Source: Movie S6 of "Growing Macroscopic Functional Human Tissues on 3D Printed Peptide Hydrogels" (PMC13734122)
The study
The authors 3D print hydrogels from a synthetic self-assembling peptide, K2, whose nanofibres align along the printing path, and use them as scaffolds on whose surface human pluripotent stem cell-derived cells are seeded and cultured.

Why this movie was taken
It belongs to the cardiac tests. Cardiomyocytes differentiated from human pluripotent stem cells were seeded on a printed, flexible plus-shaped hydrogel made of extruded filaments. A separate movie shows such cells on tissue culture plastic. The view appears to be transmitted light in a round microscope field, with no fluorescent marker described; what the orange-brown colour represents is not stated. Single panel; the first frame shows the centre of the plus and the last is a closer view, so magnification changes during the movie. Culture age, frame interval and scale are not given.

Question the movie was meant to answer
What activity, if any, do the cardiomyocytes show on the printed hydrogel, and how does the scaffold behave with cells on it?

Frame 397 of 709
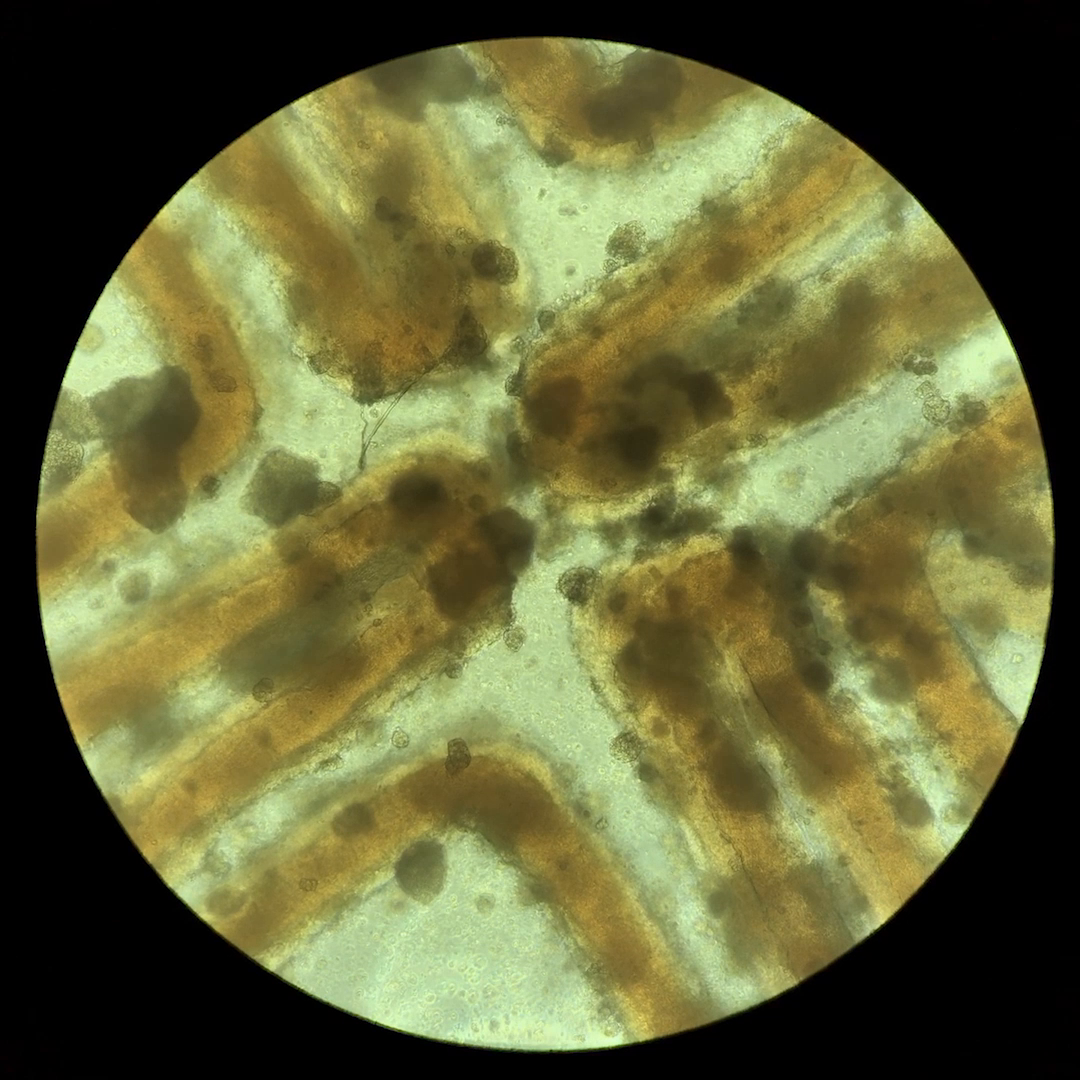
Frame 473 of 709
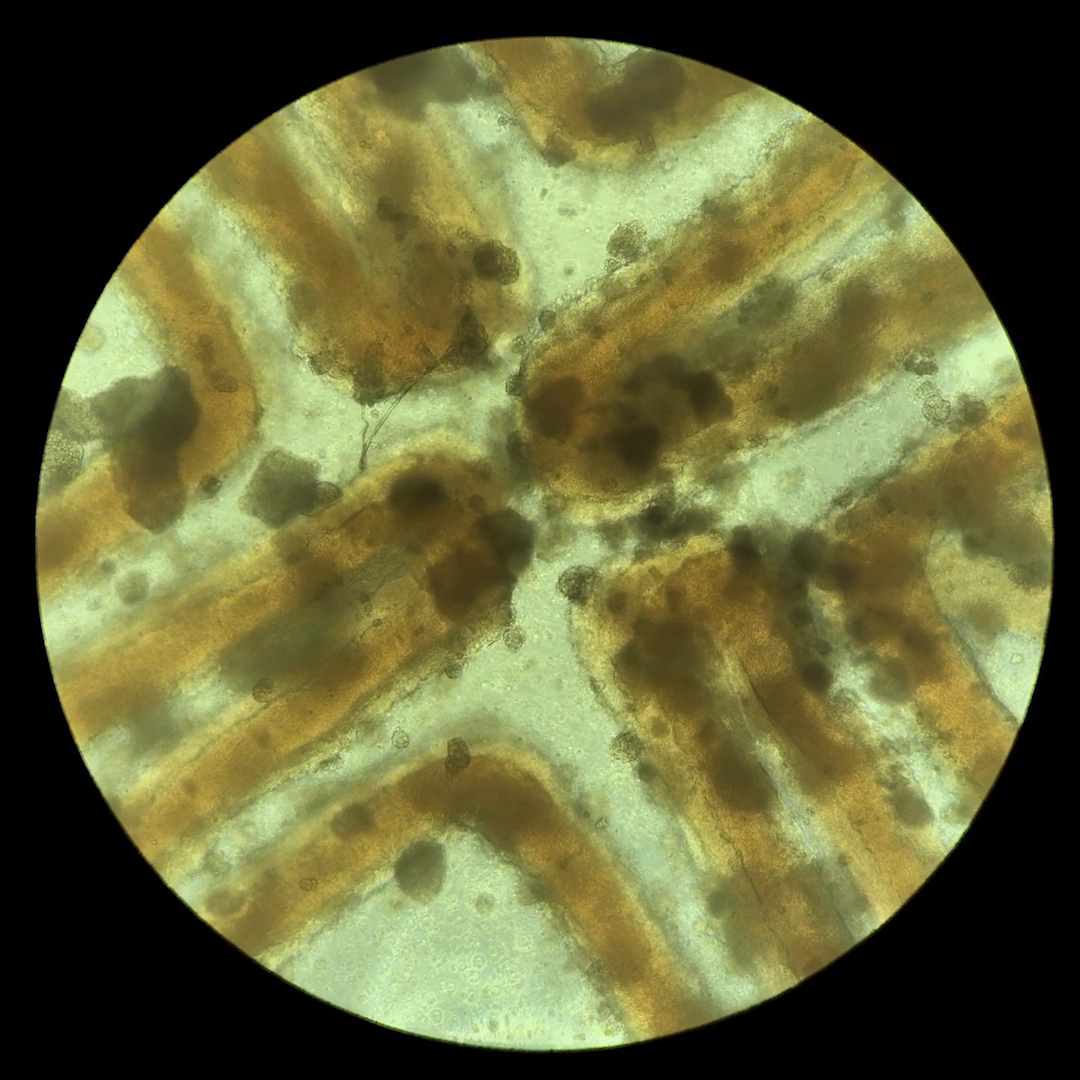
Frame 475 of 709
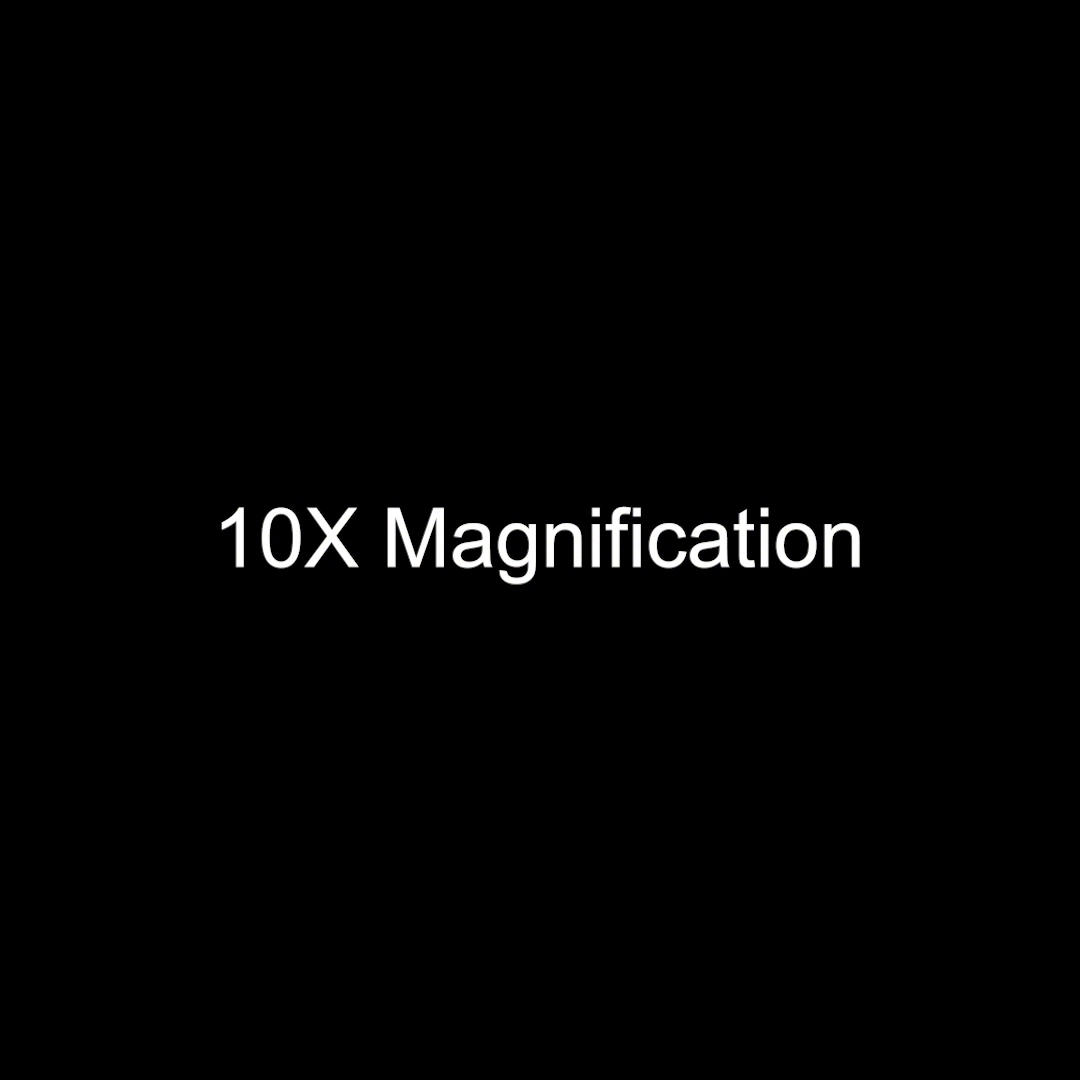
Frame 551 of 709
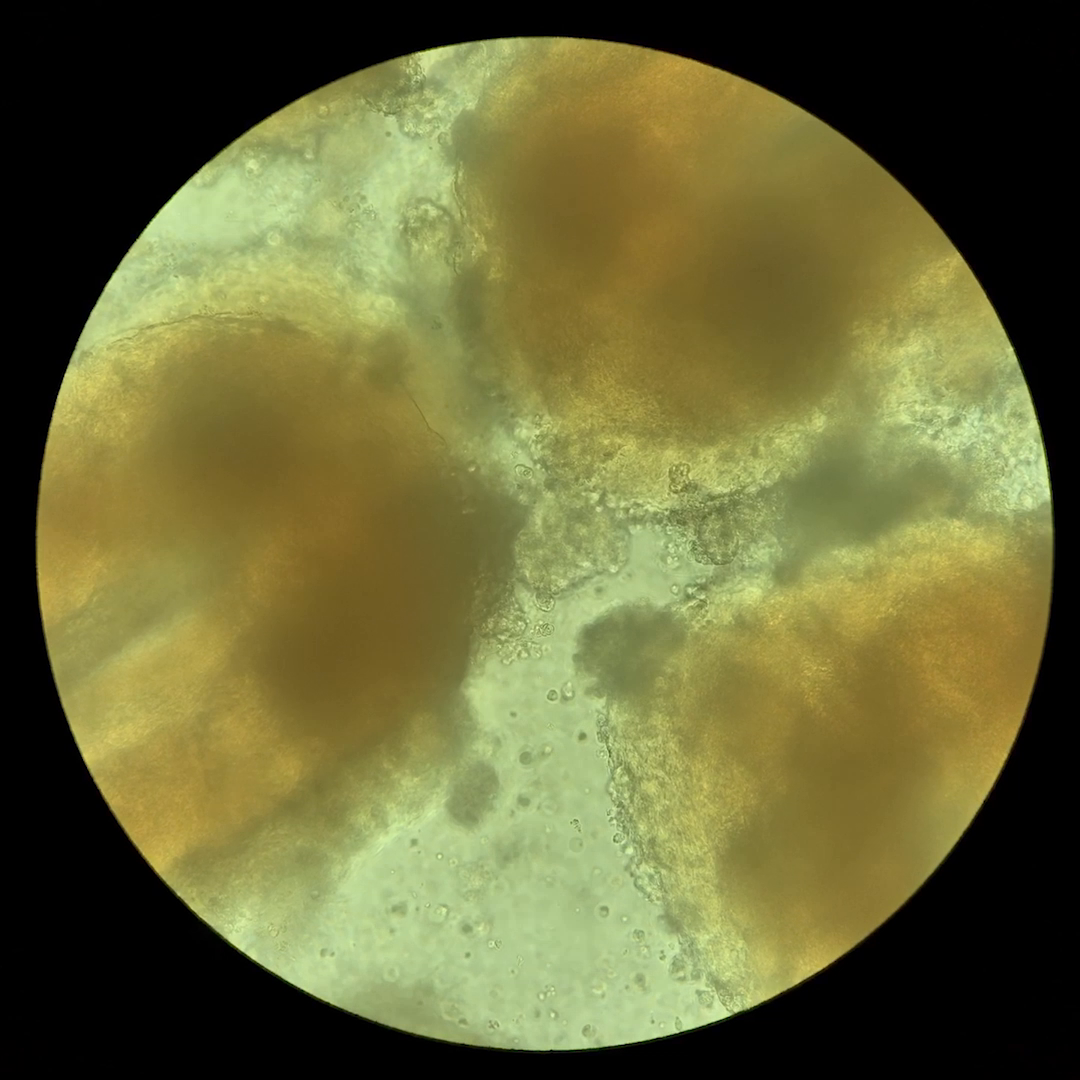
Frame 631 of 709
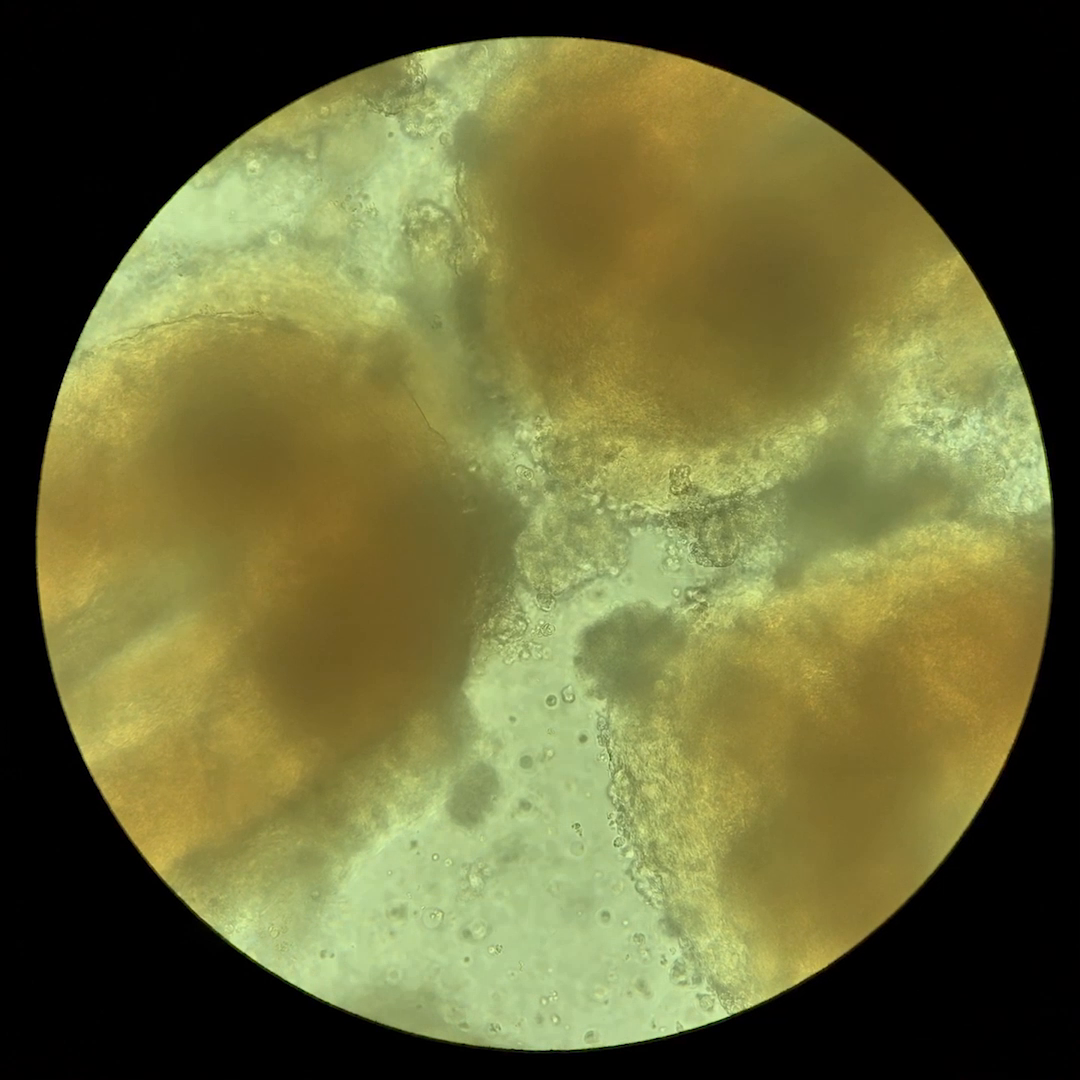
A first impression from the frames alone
Two contraction rhythms share one scaffold without locking. Seen: weaker contractions with a different direction come near frames 383 and 435 at 4X, and near 582, 637 and 691 at 10X. Strong beats start near 368, 406 and 444, and near 556, 603, 650 and 695. The weak event's delay after the preceding strong beat grows from about 15 to 29 frames at 4X, and from about 26 to 34 to 41 frames at 10X. A fixed conduction delay would keep it constant. Strong intervals at 4X stay near 38 frames wherever the weak event falls, so there is no obvious phase resetting. Inference: two pacemaking groups pull on the same gel with neither electrical nor mechanical entrainment. Established: cardiomyocyte clusters without gap-junction contact can keep separate rates. Only five clear weak events support this.

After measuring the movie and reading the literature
Two unsynchronised heartbeats share one printed gel
In one dish, heart muscle cells on a soft printed cross seem to beat to two separate clocks: a second, weaker pull keeps its own fairly even period and lands before, during or after the main beat.

Two things cannot be tested in this file: whether the two beating groups are electrically separate, and whether each ignores the other's pull. What can be tested is timing.

The print carries human heart muscle cells on a flexible plus of gel filaments. Most of its motion is one strong beat, largest in the upper-left and left of the centre. Tracking image blocks after removing camera motion shows a second, smaller beat, relatively strongest at the right and lower part, in 3 of 3 magnification clips of the same dish. Ten weak events stand above quiet frames, twice the number first listed. The two motions overlap strongly and differ little in direction; what differs is how far each part of the gel moves.

Strong beats recur every 38.4, 37.8 and 46.8 frames in the first, 4X and 10X clips, weak beats every 49.3, 51.9 and 54.4. In the two clips where some weak intervals contain one strong beat and others two, they differ by under 4 frames. The delay after the strong beat runs from about 4 to 36 frames, and one weak beat starts 3 frames before a strong one. The first reader's clock predicted unseen events: the one hidden in a strong beat was met, the earlier one came about 5 frames late. Rebound, after-contraction or a fixed delay cannot give this pattern. A lengthening delay with dropped beats fits the 10X clip alone, but not the even intervals elsewhere. The period ratio also changes between clips, against one fixed lock.

Clinicians recognise parasystole by the same marks: variable coupling, a constant own interval and fusion beats. The best explanation is two territories with separate pacemakers on one scaffold. With three or four beats per clip, mild influence of one on the other could be missed, and some strong intervals shorten in a way that would allow it.

None of four other cardiac movies shows a clear second rhythm. One period dominates on plastic (S5), on the compact plus (S7, where a faint 50-frame component stays unresolved) and in both calcium fields (S8, S9). The finding belongs to the S6 dish. The paper describes synchronous beating on the gel, citing S7, and its S6 legend mentions only beating and contraction. No passage found reports two rhythms. Figure 2 was not supplied and was not seen.

Independent clocks in poorly connected heart cells are ordinary in kind. The interest is that the gel moves on both sides without one-to-one locking, whereas compression synchronised paired human heart spheroids. Longer calcium imaging of all arms would settle it.

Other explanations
Elastic rebound or fixed conduction delay: predicts a constant lag and weak events only after strong ones. Lags run 4-36 frames and one event precedes its nearest strong beat. Under 2%.

Triggered after-contraction of the same cells: predicts coupling to the preceding beat and the same map. For: maps overlap (0.40-0.89). Against: no constant coupling, and beat-to-beat weak maps agree after the strong component is removed (0.41-0.68). About 3%.

Progressive conduction delay with dropped beats from one pacemaker: for, the 10X delays (22, 29, 36) fit and are not excluded in that clip. Against, it predicts unequal weak intervals across a dropped beat; in the other 2 clips they differ by under 3 frames, and delays approaching a whole cycle would be needed. About 5%.

Two pacemakers with partial or intermittent coupling: a variant of the best explanation. One fixed ratio is unlikely given 0.78, 0.73, 0.86, but a phase response cannot be measured. About 35%.

Camera shake, focus or splicing: global motion was removed and the same map recurs within continuous clips separated only by title cards. Under 2%.

A beating cluster outside the field pulling on the gel: compatible; it moves the second clock off-screen but does not remove it.

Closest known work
Nearest opened: PMC12666964 (passages), clinical ventricular parasystole, defined by variable coupling intervals, a constant own interval ('marching out') and fusion beats. Same timing signature; differs in being an electrical recording of a patient's heart. New here: only that the pattern appears as motion of stem-cell heart muscle on one printed peptide gel.

PMC8313529 (passages opened): pairs of human cardiac spheroids, mechanically coupled by compression without contact, synchronise. Same question; opposite outcome and a different device.

PMC9541716 (passages opened): murine monolayers on stretchable arrays; discusses gap-junction entrainment, entrainment of cells by a probe in the gel, and greater rate instability on elastic substrates. No two independent clocks on a print in the passages read.

Abstract only: PMC5797104 (theory of mechanically driven cardiomyocytes), PMC12900431 (phase resetting in human stem-cell spheroids), PMC8178324 (interval synchronisation in clusters).

Nine searches of titles and abstracts returned no paper showing dual clocks on a printed peptide hydrogel.

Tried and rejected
Raw frame difference was noisy and did not isolate the beats; block tracking replaced it. Principal components alone mixed slow drift with beats in the first clip; strong and weak templates replaced them. A second rhythm in S7 was tested with component separation and a primary-locked model: 22% of variance stayed unexplained and one residual component peaked at 49.6 frames, but others peaked at 37 and 53, the map was not coherent and the primary interval itself varies (38.6-46.4), so it is not claimed. A first attempt at that model failed on a coding error. The rise at frames 471-473 was not counted. Times in seconds are not given because the frame rate is unknown.

